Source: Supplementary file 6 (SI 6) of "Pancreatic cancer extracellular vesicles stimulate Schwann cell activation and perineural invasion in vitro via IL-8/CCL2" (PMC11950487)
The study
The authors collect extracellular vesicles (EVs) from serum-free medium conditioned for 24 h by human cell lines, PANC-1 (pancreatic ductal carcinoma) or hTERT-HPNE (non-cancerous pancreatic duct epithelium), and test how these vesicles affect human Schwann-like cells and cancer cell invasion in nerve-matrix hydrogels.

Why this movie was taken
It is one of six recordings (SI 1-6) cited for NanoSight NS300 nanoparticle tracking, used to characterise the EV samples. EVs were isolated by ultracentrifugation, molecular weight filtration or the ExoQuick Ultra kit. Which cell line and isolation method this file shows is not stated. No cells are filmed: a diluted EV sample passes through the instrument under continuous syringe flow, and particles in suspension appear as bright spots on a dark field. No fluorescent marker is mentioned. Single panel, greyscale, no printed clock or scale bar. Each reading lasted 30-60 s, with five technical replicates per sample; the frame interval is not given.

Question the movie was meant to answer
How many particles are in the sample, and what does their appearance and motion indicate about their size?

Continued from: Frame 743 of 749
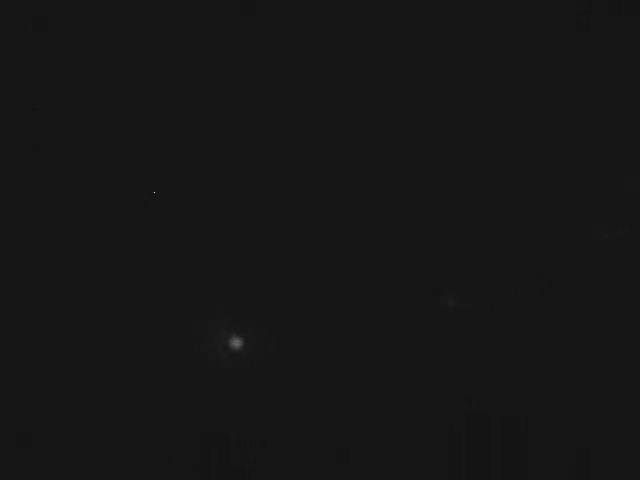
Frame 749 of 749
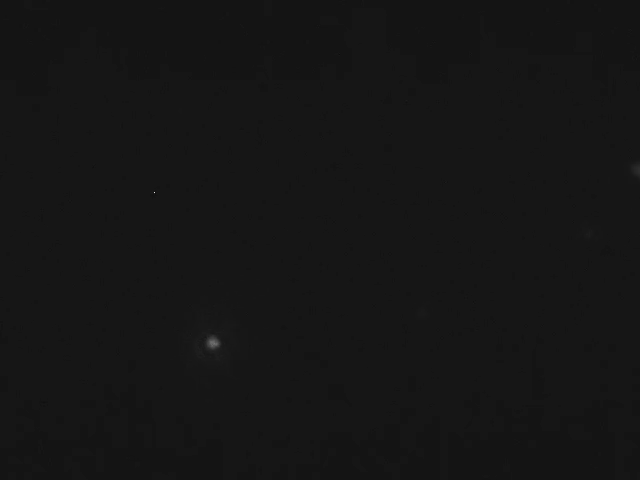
The flow goes on renewing the suspension to the last frame: the moderate scatterer and two faint particles drift downstream, and a new, moderately faint particle enters at the upstream edge. The more downstream faint particle covers nearly twice the distance of the other and strays farthest sideways, mostly in one late step. A small vesicle's Brownian motion could do this, although video compression makes such dim positions uncertain.

The moderate scatterer ends with almost no net sideways shift, having strayed one way and returned. It dims, brightens clearly and dims again while staying round, without matching changes in the faint pair. I was therefore too ready to call it vesicle-sized: it may be a vesicle, a small cluster or an aggregate.

All particles stop together at the end, probably a repeated frame. Only four are visible, so concentration and size need pooled tracks and replicate readings, and vesicle identity needs separate markers.

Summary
Human pancreatic duct cells (line unstated) release membrane-bound vesicles into serum-free medium. In suspension, flow carries them downstream while water molecules jostle them, and smaller vesicles diffuse faster. This movie shows a dilute suspension, probably mostly vesicles, with about one to six particles detectable at a time and roughly three on average. Times are frame numbers; 749 frames would fit a 30-second reading at about 25 frames per second, but the interval is not stated.

From frames 1 to 433, faint and moderate particles drifted the same way, strayed sideways independently, and faded in and out, partly by moving in depth. Two strong scatterers passed through, and both flickered: the first collapsed around 57–61 but drifted on as a faint spot until about 89; the second (257–383) alternated between a round, ringed core and a two-lobed one. A third slid along the field's side edge as a diffuse glow (499–553). By 581 earlier particles had been replaced, and a very strong scatterer was entering. Between 589 and 665 it repeatedly saturated and dimmed without matching changes in the faint particles, so it was probably a rotating aggregate or debris; it then weakened for good and was nearly lost by 709. A moderate scatterer entered around 635. At 749, it, two very faint particles and a new arrival remained. Some shared pauses may be repeated frames or brief stalls of the flow.

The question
The movie answers this partly. It shows a sparse sample: four or five particles at frame 1, three at 245, two at 433 and four at 749, against a recommended 20–60 per field, which corresponds to about 2–10 × 10⁸ per mL (PMC3760643). Scaled from that, this suggests roughly 10⁷–10⁸ particles per mL after dilution. The original concentration is unknown because the dilution is not given. Of the companion files, 4 and 5 are similarly sparse, while 1–3 hold at least ten times more bright particles per frame; sample, dilution or camera setting could explain this.

Sizes look mixed. Over frames 589–639 the very strong scatterer's mean-square sideways wander was about a third to a quarter that of two faint particles, which suggests a diameter roughly three to four times theirs, with large error. The ringed scatterer also stepped little. The first strong scatterer did not, so brightness alone does not rank size; it also reflects focus, composition and orientation. Without scale, timing and pooled, drift-corrected tracks, no diameter can be given. Nothing here proves vesicle identity.

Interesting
First, strong scatterers flickered (19–57, 273–383, 589–665). They could be clustered vesicles, aggregated protein or debris, and might deliver a disproportionate dose to Schwann-like cells. The ringed one changed lobes and axis while its rings kept their width, which argues against focus. I am fairly confident that it and the very strong one rotate, but not of their composition; tracking cannot tell vesicle aggregates from large vesicles (PMC3760643). Detergent or protease treatment, cryo-electron microscopy and blank-buffer or unconditioned-medium controls could distinguish these.

Second, many particles hovered near the detection limit and vanished or appeared inside the field (133–199, 339, 623–649). A population of small vesicles may be undercounted. I am fairly confident that detection was incomplete, but less sure that these particles are small rather than defocused. Nano-flow cytometry with membrane dye and CD9, CD63 or CD81 antibodies, plus cryo-electron microscopy, could test this.

Third, moderate scatterers also changed brightness (255–345, 637–749), the later one while staying round and out of step with the very strong one. They may be small clusters or vesicles moving through uneven light. Confidence is low. Repeating the recording with spherical beads and dye-labelled vesicles, comparing isolation methods, would show whether the flicker belongs to the particles.

